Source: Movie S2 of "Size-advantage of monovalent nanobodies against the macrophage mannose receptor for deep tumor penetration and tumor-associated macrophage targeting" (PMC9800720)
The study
The authors use intravital microscopy in living, anaesthetised mice to follow fluorescent nanobodies (small single-domain antibody fragments) that bind the macrophage mannose receptor (MMR, CD206). They compare a monovalent and a bivalent format in liver, healthy muscle and tumour.

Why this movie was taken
It is the liver recording for the bivalent format given alone; companion movies show the monovalent format, with and without unlabelled bivalent nanobody given beforehand. The exposed liver of a healthy mouse (C57BL/6 background) is imaged by confocal microscope. FITC-dextran, injected into the blood, marks the vessels (green). Cy5-labelled bivalent anti-MMR nanobody (2 nmol; taken to be the red channel, as the colours are not stated) is injected intravenously about 20 s after recording starts. Single panel; Z-stacks are shown as projections, about 4.7 s apart. The printed clock (min:s) runs from 00:00 to 23:25. Scale bar 100 µm.

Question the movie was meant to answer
After injection, when and where does the bivalent nanobody signal appear in the liver, and how does it change over time?

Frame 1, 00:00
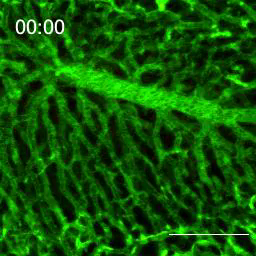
The liver's blood is flowing through an open, perfused network, with no nanobody aboard yet. FITC-dextran fills a straight venule roughly 25 µm wide and the sinusoids that join it. The long, nearly parallel sinusoids running into its flank suggest a central venule collecting blood, though flow direction cannot be read from one frame. The dark gaps between sinusoids are plates of hepatocytes, which exclude the dextran.

Sinusoids are lined by fenestrated endothelial cells (LSECs), with Kupffer cells lodged in the lumen. From other work, LSECs carry abundant MMR, which they use to clear glycoproteins from blood and recycle rapidly; some Kupffer cells express it too. The receptor therefore faces the bloodstream, and a nanobody need not cross a tight barrier to reach it. The bivalent format has two binding sites, so it should hold on longer through avidity.

The injection, about 20 s away, tests whether the nanobody simply passes through with the plasma or is captured on sinusoid walls, and for how long. The Cy5 channel now shows only faint specks, probably background or autofluorescence. Small dextran-bright patches along some sinusoids, away from the venule, may be dextran already taken up by scavenging cells, since MMR can itself bind dextran.

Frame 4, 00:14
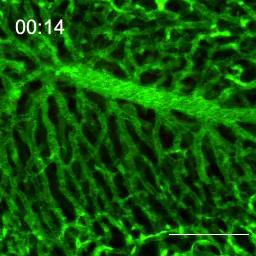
The liver is still in its pre-injection state: the sinusoids and venule stay filled with FITC-dextran, and no Cy5 signal rises above the faint specks present at the start. That fits an injection due at about 20 s, and it gives a stable baseline, so a later rise in Cy5 along the vessels can be credited to the nanobody.

Blood is probably moving briskly through the venule. Its fine, streaky grain is rearranged in every image, as expected if red cells, which exclude dextran, are sweeping through the labelled plasma, although scan noise may add to it. The dextran-bright patches on sinusoids away from the venule, by contrast, keep their places and shapes. Flowing plasma would probably have been replaced in that time, so this favours dextran held in or on wall or lumen-resident cells, though locally stagnant plasma remains possible.

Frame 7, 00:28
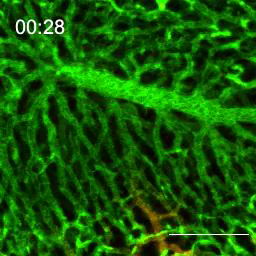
The first nanobody has reached this part of the liver. Cy5 is still absent at 00:23, but by 00:28 it fills a small branching group of sinusoids well away from the venule, roughly 8 s after the planned injection. That delay fits passage through the heart and lungs. Arrival in so few channels suggests that one inlet delivers ahead of its neighbours, perhaps a branch fed early by the hepatic artery, since blood routed through the gut to the portal vein takes longer.

The signal weakens toward the venule, which itself shows no Cy5. This supports the earlier idea that blood drains toward a central venule, and makes the labelled end the upstream, probably periportal, side. The stable dextran-bright patches are common there too, consistent with the periportal bias of Kupffer cells known from other work.

Whether this nanobody is still in plasma or already held by MMR on LSECs cannot be told yet; retention after the front passes would favour binding.

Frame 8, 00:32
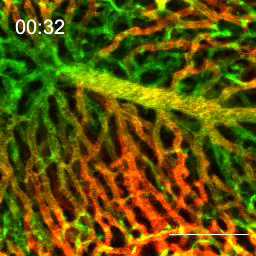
The nanobody bolus is now sweeping through much of the lobule and draining into the venule. In under 5 s, Cy5 has crossed the remaining 100 µm or so from the first labelled sinusoids to the venule, at least 20 µm/s, which fits carriage by flowing plasma. Sinusoids on both flanks carry it, strongest far from the venule and weaker toward it, which strongly supports a central venule fed from upstream inlets. The early branch had only a few seconds' head start.

The venule's tapering end and the sinusoids converging there remain mostly dextran-only, while Cy5 builds along the rest of it, so blood probably flows away from that end, gathering nanobody from each tributary. Neighbouring sinusoids still differ sharply, probably reflecting unequal path lengths and flow speeds.

The upstream-to-downstream gradient could be the arriving front, or early capture by MMR on LSECs; Cy5 across the lumens and in venous blood shows that much is still passing through. Hepatocyte plates stay dark.

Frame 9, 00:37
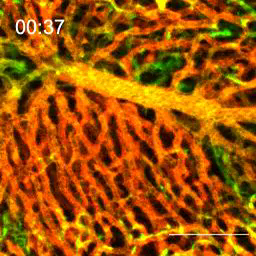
The nanobody has now reached nearly all of the lobule's visible microcirculation, about 9 s after its first appearance here. Most sinusoids that carried only dextran at 00:32 now carry strong Cy5, as does the venule along its whole length; roughly nine-tenths of the sinusoidal area has passed half of its plateau. Their lag therefore reflected slower or longer supply routes, not lack of flow.

A few pockets remain behind although they hold dextran: sinusoids beyond the venule's tapering end, about half filled, a loop beside the venule, a strip on its opposite flank and a patch farther upstream. Blood there is probably slow or temporarily stalled, holding dextran from before the injection. This revives stagnant plasma as an explanation for some stable dextran patches; others have gained Cy5, so those sites are accessible to the nanobody.

The wide venule has reached the top of the Cy5 display range over much of its area, so from here its Cy5 relative to dextran is understated, and a comparison with the thinner sinusoids cannot show early binding to MMR. Most hepatocyte plates remain dark, with faint Cy5 over some that is probably projected from sinusoids at other depths.

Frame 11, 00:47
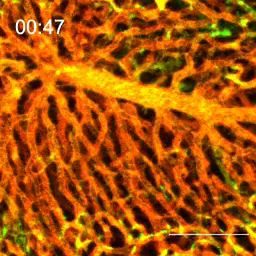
The last slowly supplied sinusoids are now receiving nanobody, each at its own pace. Those beyond the venule's tapering end fill by 00:42. The loop beside the venule and the strip on its opposite flank gain Cy5 more gradually: the strip is nearly level with its neighbours by 00:47, whereas parts of the loop remain dextran-rich. These channels were therefore slowly perfused rather than blocked, probably on long or low-pressure routes. The upstream patch lags in a similar way. One compact, very dextran-bright spot on the loop's side is also gaining Cy5, but far more slowly than the sinusoids beside it, as if its contents exchange poorly with plasma or a cell is taking up nanobody gradually.

In the sinusoids filled earlier, Cy5 has already levelled off and does not fall. A short bolus passing through would have left a peak and then a dip, so either the injected dose has mixed into the circulation and holds a steady plasma level, or binding is making up for any fall. The venule cannot decide between these, because most of its Cy5 is at the display ceiling.

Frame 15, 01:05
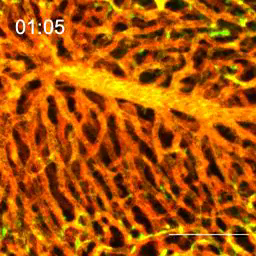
The slowest sinusoids have now exchanged most of their pre-injection plasma for nanobody-bearing blood, so perfusion of this part of the lobule is nearly complete. The strip flanking the venule and the upstream patch lose most of their dextran-only appearance by about 00:56, while the loop on the other flank changes more gradually until 01:05. These routes therefore lag the first arrival by roughly 30 s, and the patch's recent change argues against lasting stagnation there.

One compact, dextran-rich spot upstream, on the loop's side of the venule, is slower still. Its Cy5 has climbed at every step since 00:32 but remains low for its very bright dextran. Dextran held by a cell, perhaps a Kupffer cell that is now collecting nanobody, would fit, as would a nearly stalled pocket that exchanges plasma slowly. Several other dextran-rich spots filled with Cy5 within seconds, so they are not all alike.

Elsewhere the balance is steady. Recirculating nanobody could sustain this as well as capture by MMR on LSECs, and clearance from venous blood would separate them. Most hepatocyte plates remain dark, giving no sign of substantial hepatocyte uptake.

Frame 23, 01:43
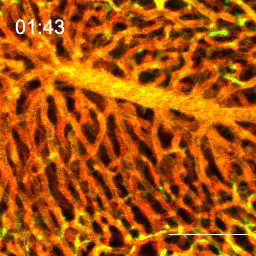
The liver has settled into a near-steady state: over these 38 s no sinusoid fills or clears lastingly, and the venule still carries Cy5 along its length. Plenty of nanobody therefore remains in the blood leaving the lobule. A bivalent nanobody, about 30 kDa, is usually filtered by the kidney over minutes, so visible clearance would not necessarily be expected yet.

Most of the venule stays at the top of the Cy5 display range, so an early fall in plasma nanobody could be hidden there and its balance with dextran cannot be compared with that of the sinusoids. Capture by MMR on LSECs is likely from their known biology, but nothing in this interval shows it. The sinusoidal signal remains diffuse, without clear Cy5 puncta, so internalisation cannot be judged.

The compact dextran-rich spot upstream keeps its place and has gained more Cy5, coming close to the level of nearby sinusoids by about 01:24, although its dextran is so bright that it still looks dextran-rich. Slow plasma exchange or gradual capture by a cell could both do this. Most hepatocyte plates remain dark.

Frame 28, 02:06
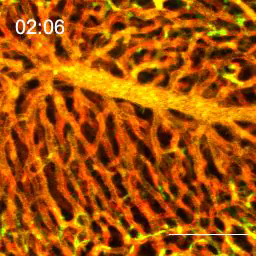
The liver largely holds its near-steady state, now about 100 s after the nanobody first arrived. The sinusoids keep strong Cy5, only a few percent below its level at 01:43, a change too small to separate from variation in focus. The venule still carries Cy5 throughout, so free nanobody is clearly circulating. Most of it remains at the display ceiling, however, so a moderate loss of nanobody from plasma could not be seen there, and the small changes in its balance with dextran say little.

The slowly supplied loop beside the venule fluctuates between more and less dextran-rich without a lasting change, which fits variable flow there, although small shifts in focus could do the same. The compact dextran-rich spot on that side keeps its place and has largely stopped gaining Cy5, as expected if slow exchange or uptake there is approaching balance. Most hepatocyte plates stay dark and no clear Cy5 puncta have formed, so neither substantial hepatocyte uptake nor internalisation by sinusoidal cells can be shown.

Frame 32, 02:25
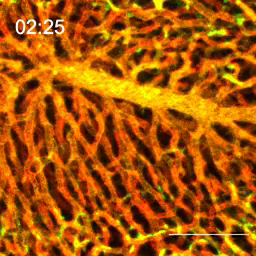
The liver stays in its near-steady state two minutes after the nanobody arrived, with supply, washout and any binding roughly in balance. The venule still carries Cy5 along its length, mostly at the display ceiling, so clearance from plasma is still not established. Dextran brightens slightly across the field during this interval, and Cy5 in the sinusoids with it, which points to a small change of focus rather than new delivery.

Some sinusoid margins and small patches beside the venule stay rich in Cy5 but poor in dextran, keeping their places over these 19 s. Nanobody mixed freely in plasma should track dextran, so this modestly supports nanobody held by MMR on LSECs, or having entered the narrow space behind their fenestrae. Vessels at other depths or slight channel misalignment could look similar.

The compact dextran-rich spots also stay put, as expected if cells hold the dextran, and the slow one on the loop's side now carries about as much Cy5 as nearby sinusoids. Most hepatocyte plates remain dark.

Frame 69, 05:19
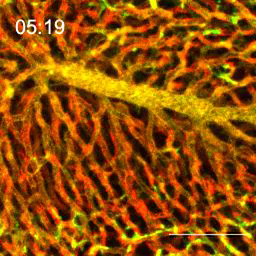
The liver's circulating nanobody is now visibly falling. The venule has moved clearly toward dextran since 02:25: its wider downstream part begins to drop below the display ceiling around 03:00, the shift is evident by 04:13 and it continues through 05:19. Because much of the venule was at that ceiling, the fall probably began earlier and is larger than it looks. Renal filtration and capture in liver and other MMR-rich tissues are the likely routes; after injection of a related anti-MMR nanobody in mice, kidney and liver took up the most tracer per gram among the organs examined (PMC6340911). Nanobody is not gone from the blood.

Sinusoids respond unevenly. Stretches joining the venule lose about a fifth of their Cy5 and become more dextran-like, whereas those farther upstream lose only about a tenth, much of it matched by dimmer dextran, and stay strongly Cy5-rich. Nanobody mixed freely in plasma should decline relative to dextran in all these vessels, so its persistence upstream now supports capture by MMR, chiefly on LSECs. Bleaching should not preferentially dim constantly renewed venous blood.

The zonal contrast may reflect more accessible MMR upstream, or binding there before blood reaches the venule. The signal remains mostly sinusoidal, and hepatocyte plates stay largely dark; surface binding still cannot be distinguished from internalisation.

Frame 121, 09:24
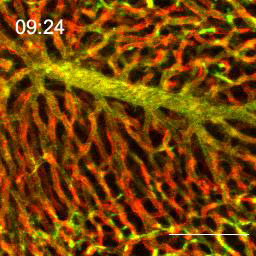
The liver is keeping much of the nanobody in its sinusoids while the blood draining it steadily loses more. Since 05:19 the venule has shifted further toward dextran at an even pace, with no pause, losing roughly a sixth of its Cy5 relative to dextran. Some Cy5 remains there, so the plasma is not yet cleared. The short sinusoids joining the venule follow it, as expected where plasma supplies most of the signal.

Farther upstream, sinusoids remain strongly Cy5-rich nearly nine minutes after arrival. They too are dimmer than at 05:19, by about a sixth, but dextran dims there almost as much, so their balance hardly changes; falling plasma nanobody and a slow change of depth probably both contribute. Many now show narrow, Cy5-rich margins beside more dextran-like lumens. As the plasma share falls, this pattern probably exposes nanobody bound to or taken up by LSECs through MMR, with avidity and rebinding slowing its loss. Resolution does not separate surface from endosomes.

The compact dextran-rich spot on the loop's side stays put and no longer gains Cy5. It had filled slowly, so the cell or pocket there is not closed to the nanobody. Hepatocyte plates remain mostly dark.

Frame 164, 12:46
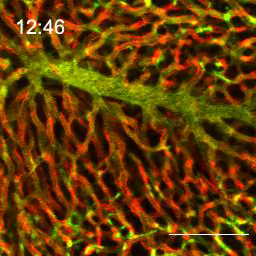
Nanobody keeps leaving the circulation while sinusoids upstream keep theirs in balance with dextran. The venule has moved further toward dextran since 09:24, gradually through the whole interval. Its Cy5 has fallen by about a quarter. Its dextran is dimmer too, most in the wider downstream part, as the vessel slips partly out of focus, but Cy5 falls further than dextran, so nanobody is truly being lost from the blood. A Cy5-rich segment crossing its tapering end, probably a sinusoid at another depth, now stands out as the blood signal fades.

Upstream sinusoids remain strongly Cy5-rich about 12 minutes after arrival. Their Cy5 is somewhat dimmer, but no more so than their dextran. With less plasma nanobody to replenish them, this further favours capture by MMR, chiefly on LSECs, whether nanobody stays at the surface or enters endosomes.

On the loop's side of the venule, a dextran-rich patch emerges from about 10:00 beside a Cy5-rich one and is clear by 11:40. These may be neighbouring cells with different uptake, perhaps a Kupffer cell beside an LSEC, but the slow change of depth could have brought the patch into view. Most hepatocyte plates stay dark.

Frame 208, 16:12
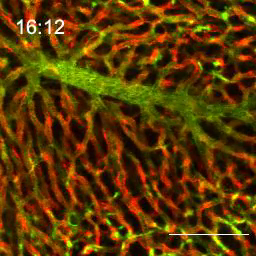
Plasma and sinusoid walls keep diverging: blood leaving the lobule loses more nanobody while upstream sinusoids change little relative to dextran. Since 12:46 the venule has shifted further toward dextran, by about an eighth, in a gradual and slowing decline. A trace of Cy5 persists in the venule, perhaps nanobody still circulating or slowly released from MMR and carried out, although signal from overlapping sinusoids could add to it.

The short sinusoids joining the venule again follow it, and several nearby lumens look duller. Upstream, Cy5-rich margins stay in place about 16 minutes after arrival, though slightly dimmer. Simple exchange with nanobody-poor plasma should have faded them relative to dextran as it did the venule, so slow dissociation, rebinding or uptake by LSECs is probably at work; the diffuse signal still cannot separate these.

The neighbouring dextran-rich and Cy5-rich patches on the loop's side persist, so they are not a momentary flicker and probably mark distinct cells or compartments. A lasting change of depth may still be what revealed them, since the tissue around them continues to drift. Hepatocyte plates stay mostly dark.

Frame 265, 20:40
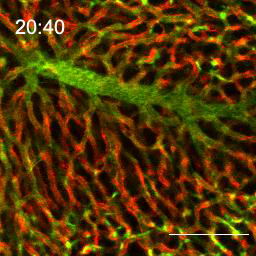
The sinusoids still hold nanobody about 20 minutes after it arrived, while the blood draining the lobule continues to lose it, now more slowly. Since 16:12 the venule has moved a further seventh toward dextran. That is about the same step as over the previous three and a half minutes, but spread over four and a half, so plasma loss is probably approaching its slow tail. The Cy5-rich segment crossing the venule's tapering end keeps most of its signal, which argues against bleaching as the main cause of the venule's change.

Upstream sinusoids keep Cy5-rich walls and patches in the same places, with less than a tenth lost over this interval, consistent with a durable MMR-held pool, chiefly on LSECs. From other work, LSECs internalise MMR ligands with a half-life of about 10 s and then recycle the receptor (PMC8542980), so part of this pool is probably intracellular by now. Cy5 can outlast a degraded protein, so the signal need not be intact nanobody. No distinct puncta resolve this, and the contribution of bivalency needs the monovalent comparison. Hepatocyte plates remain mostly dark.

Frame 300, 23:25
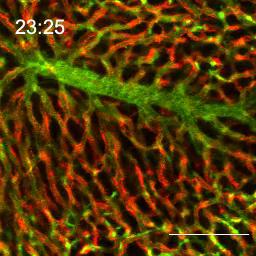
The liver ends the recording with its nanobody divided between a depleted plasma pool and a persistent sinusoidal one. Since 20:40 the venule has become only slightly more dextran-like, a change close to the flicker between images but in the same direction as before. Flow continues, as the venule's grain is still rearranged between images, so the retained signal is not explained by stagnant blood.

Upstream sinusoids keep Cy5-rich walls in the same places, with no clear decline since 20:40. Overall, nanobody arrived with the blood within seconds and filled nearly all sinusoids by about 01:05. Cy5 then faded to about a third of its displayed peak in the venule, or less given the display ceiling. Upstream sinusoids lost about half of theirs, but dextran fell almost as much there, so the walls kept a high share of nanobody, helped in appearance by a slow change of depth. That fits partial retention by MMR, chiefly on LSECs, but specificity needs the blocking comparison, and surface and endosomal pools remain unresolved. Hepatocyte plates stay mostly dark, and some dextran-rich spots persist.

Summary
The liver receives nanobody through its sinusoids, drains blood into a central venule and keeps part of the nanobody on or in cells lining the sinusoids. Before injection, dextran outlined a perfused network without Cy5 signal. Nanobody entered a few upstream sinusoids at 00:28, reached the venule by 00:32 and filled most channels by 00:37; slower routes caught up by about 01:05. An apparent steady state followed until about 02:25, but Cy5 in the venule was at the display ceiling, so early loss from plasma would not have shown. The venule was clearly more dextran-like by 04:13 and kept changing gradually, more slowly late on, to 23:25. Sinusoids near the venule partly followed. Those farther upstream lost about half of their Cy5, mostly by 16:12, but their dextran dimmed almost as much, and they kept narrow Cy5-rich margins and patches. Capture by MMR, chiefly on LSECs known from other work to carry it, probably explains this, with avidity and uptake possibly prolonging retention. Hepatocyte plates stayed mostly dark. The tissue drifted and its depth changed slowly, so sites were followed relative to neighbouring vessels and Cy5 was judged against dextran.

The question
The movie answers partly: timing and broad location are clear, molecular cause is not. Nanobody is absent at 00:23, first visible at 00:28 and widespread at 00:37, in both sinusoids and venule. At 02:06 both still carry it. By 09:24 the venule is visibly depleted and sinusoids upstream retain Cy5; relative to dextran they then hold nearly twice the venule's level, a contrast strongest at 23:25. In the companion liver movie of monovalent nanobody after blocking, Cy5 fades from sinusoids almost as fully as from the venule by 09:24, so sinusoidal retention is probably MMR-dependent; the bivalent format itself was not blocked. Other work agrees: excess unlabelled anti-MMR nanobody cut liver uptake almost threefold in mice (PMC6340911). The unblocked monovalent movie also keeps some sinusoidal Cy5, so an advantage of bivalency needs matched display settings and quantified channels. The kymograph, near the venule's tapering end, shows the abrupt arrival and gradual shift toward dextran, although drift changes the tissue under its line. Cell identity, and surface versus internal signal, need cell markers.

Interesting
1. Sinusoids retain nanobody unevenly, more upstream than beside the venule (05:19 to 23:25). LSECs there may display more MMR, or capture nanobody first. I am fairly sure of the pattern, but not its cause. MMR staining with zonal markers, and a saturating dose, would help separate these.

2. Neighbouring sinusoids fill up to about 30 s apart (00:28 to 01:05). Supply routes probably differ in resistance or arterial input. The delay is clear, the mechanism uncertain. Repeated boluses with red-cell tracking, before and after brief hepatic-artery occlusion, would test it.

3. Compact dextran-rich spots differ in how they take up Cy5. Many fill within seconds, but one on the loop's side climbs slowly from 00:32 to about 02:25, and another patch appears beside a Cy5-rich one from about 10:00. They may be Kupffer cells holding dextran; in mice only about 15 to 30% of these carry MMR (PMC8459394). A poorly exchanging pocket, or a change of depth for the later patch, could look similar. I am fairly sure of the slow filling, but unsure of cell identity. F4/80 and LSEC labelling, with MMR staining of the same site, would test this; exchanging the fluorophores would check for dye effects.

